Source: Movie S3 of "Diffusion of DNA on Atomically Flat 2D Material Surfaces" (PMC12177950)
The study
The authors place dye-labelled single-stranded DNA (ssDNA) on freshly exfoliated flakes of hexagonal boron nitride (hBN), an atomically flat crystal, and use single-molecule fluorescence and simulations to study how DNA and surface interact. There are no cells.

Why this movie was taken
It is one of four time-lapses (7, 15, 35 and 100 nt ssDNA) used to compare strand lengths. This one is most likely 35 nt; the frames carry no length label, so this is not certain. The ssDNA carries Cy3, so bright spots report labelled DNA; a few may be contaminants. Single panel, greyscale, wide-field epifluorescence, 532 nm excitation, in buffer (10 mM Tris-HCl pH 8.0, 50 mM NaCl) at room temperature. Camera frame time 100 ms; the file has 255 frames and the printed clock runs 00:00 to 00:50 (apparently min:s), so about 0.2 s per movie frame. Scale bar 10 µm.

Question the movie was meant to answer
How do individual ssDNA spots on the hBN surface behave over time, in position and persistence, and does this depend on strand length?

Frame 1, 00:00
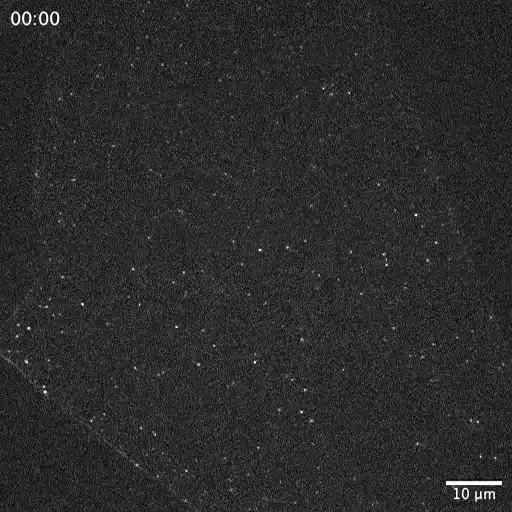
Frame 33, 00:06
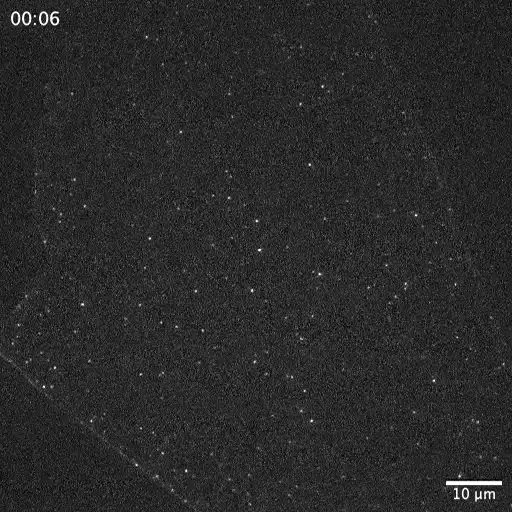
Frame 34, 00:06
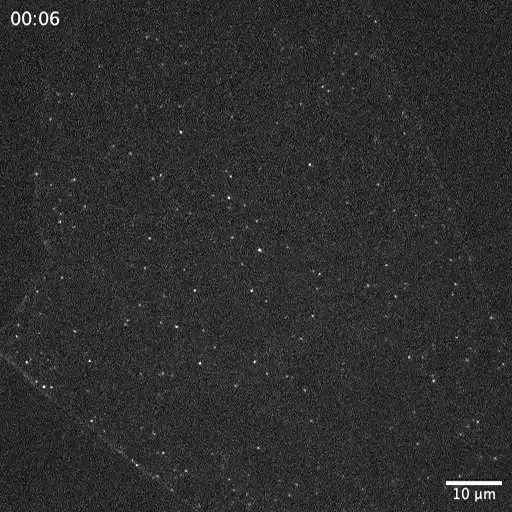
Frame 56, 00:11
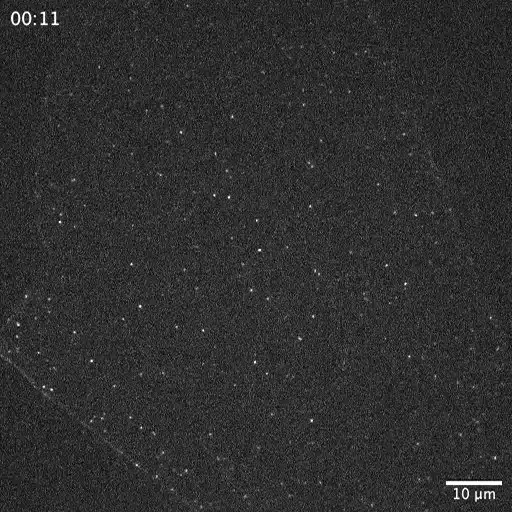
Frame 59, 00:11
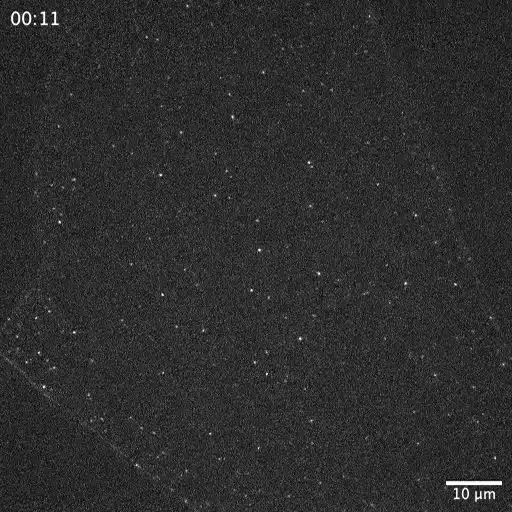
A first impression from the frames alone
One straight track about 3 µm long is used repeatedly for 35 s. Cy3 signal keeps appearing on one narrow line running almost up-down in the image, from frame 8 or earlier until about frame 177. It lies at different points along the line and is sometimes smeared or double (around frames 90-102, and two spots on the line at frame 150). The notes follow one strand sliding here. The contact sheets suggest the line itself is a lasting feature, used by a returning strand or by several strands, and it is almost unlit afterwards. A step edge or wrinkle that confines DNA to one dimension is the simplest inference. Two emitters on it at once would also allow a test of whether strands can pass each other in one dimension.

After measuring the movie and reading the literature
The straight DNA track is not a line
What looked like one straight track used repeatedly by DNA on a crystal surface is a flickering, nearly fixed spot with another spot, probably a second strand, wandering in two dimensions just above it.

Short strands of DNA on boron nitride stick, wander over flat terraces, or sometimes run along a straight line. The first reader saw light returning to one near-vertical line for 35 s and inferred a lasting one-dimensional track shared by strands.

The light is there. Spots recur at this site in 137 frames between 7 and 178, two are fitted together in 21 of them, and none passes threshold later. Drift is at most 0.03 pixel to frame 250. The whole patch is indeed longer up-down than sideways (86 degrees).

The line is not. Positions cover 2.2 by 1.4 µm, and 72% of 158 lie more than 105 nm from the best line; a curve does no better. The same measure on four straight tracks elsewhere in this movie gives widths of 35-51 nm with at most 8% off-line, in four of four. The reader's own refuting condition is met.

Instead there is a lower spot that flickers and stays put, apart from a shift of about 0.3 µm between frames 45 and 92, and an upper spot that wanders. The upper one steps about equally in x and y, with a modest diagonal preference (p = 0.002) that is not the claimed axis, and ranges up to 1.1 µm sideways at one height. One above the other, they look like a track in a few stills.

Are they two strands? Probably, but the evidence is mixed. Against it, the upper spot is detected less often when the lower is lit (21 of 41 frames against 96 of 131, p = 0.012), and total light does not simply add. For it, fitting both spots together finds upper signal in 33 of 36 lower-lit and 89 of 97 lower-dark frames, equally bright. I put two strands at 0.8.

What makes the lower spot flicker, and what keeps the upper one in its patch, is untested. Dye blinking and temporary binding of DNA to defects on this crystal are both in print, and the source paper already lists wandering, stopping, straight-line motion and anchoring. I did not find this site in the figures viewed, nor any surface image of it.

Straight-looking tracks occur in all three sister movies tracked (4, 19, 3), but slow random walks can pass that rule by chance, so I claim nothing from those counts.

The strand-passing test cannot be made here. The finding is a misreading, of low interest.

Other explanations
1. Persistent 1D line: favoured only by the 86 degree long axis of the whole patch; against, across-width 274 nm versus 35-51 nm (robust) for 4 of 4 straight tracks, 72% off-line. About 0.02.
2. One strand hopping between lower trap and upper area: for, 21/41 v 96/131 detections and non-additive total brightness; against, 33/36 v 89/97 in the joint fit, no brightness loss, correlation near 0. About 0.12.
3. Bent or branched line: cubic residual 253 nm, paths cross and loop. About 0.02.
4. More than two strands in succession: not excluded; identity is lost in dark gaps. Compatible with the best explanation.
5. Terrace boundary confining the upper spot: compatible; the 50 degree bias (p = 0.002) could come from it. Untested.
6. Drift, duplicated frames or noise: at most 0.03 px drift to frame 250, no identical frames, spots plainly visible. Under 0.02.

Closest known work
PMC12177950 (source, opened in passages): nearest; same system, already reports 2D diffusion, anchoring and straight-line motion. Left as new: nothing but the description of this one site.
PMC13195644 (opened in passages): a different dye on ssDNA blinks on hBN, and defects can temporarily bind DNA; consistent with a flickering fixed spot; no 1D track.
PMC6787186 (not opened; abstract opening only): ssDNA stretching on graphene/hBN heterostructures; engineered guiding.

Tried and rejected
Straight and cubic line fits (residuals 253-274 nm). Time windows: some look narrow because they mix the two spots. Hopping: raw detection counts lean for it, joint fit against. Flake-edge box as positive control failed by contamination; one of the four good tracks has stray points (range 1.5 µm across, 3% beyond 105 nm). The straightness rule of a check has chance passes for slow walks. Order of two emitters: the upper stayed above the lower, but without a line this says nothing about passing. A check's detection threshold is permissive over the whole field (34,935 localisations); a check used a stricter one.

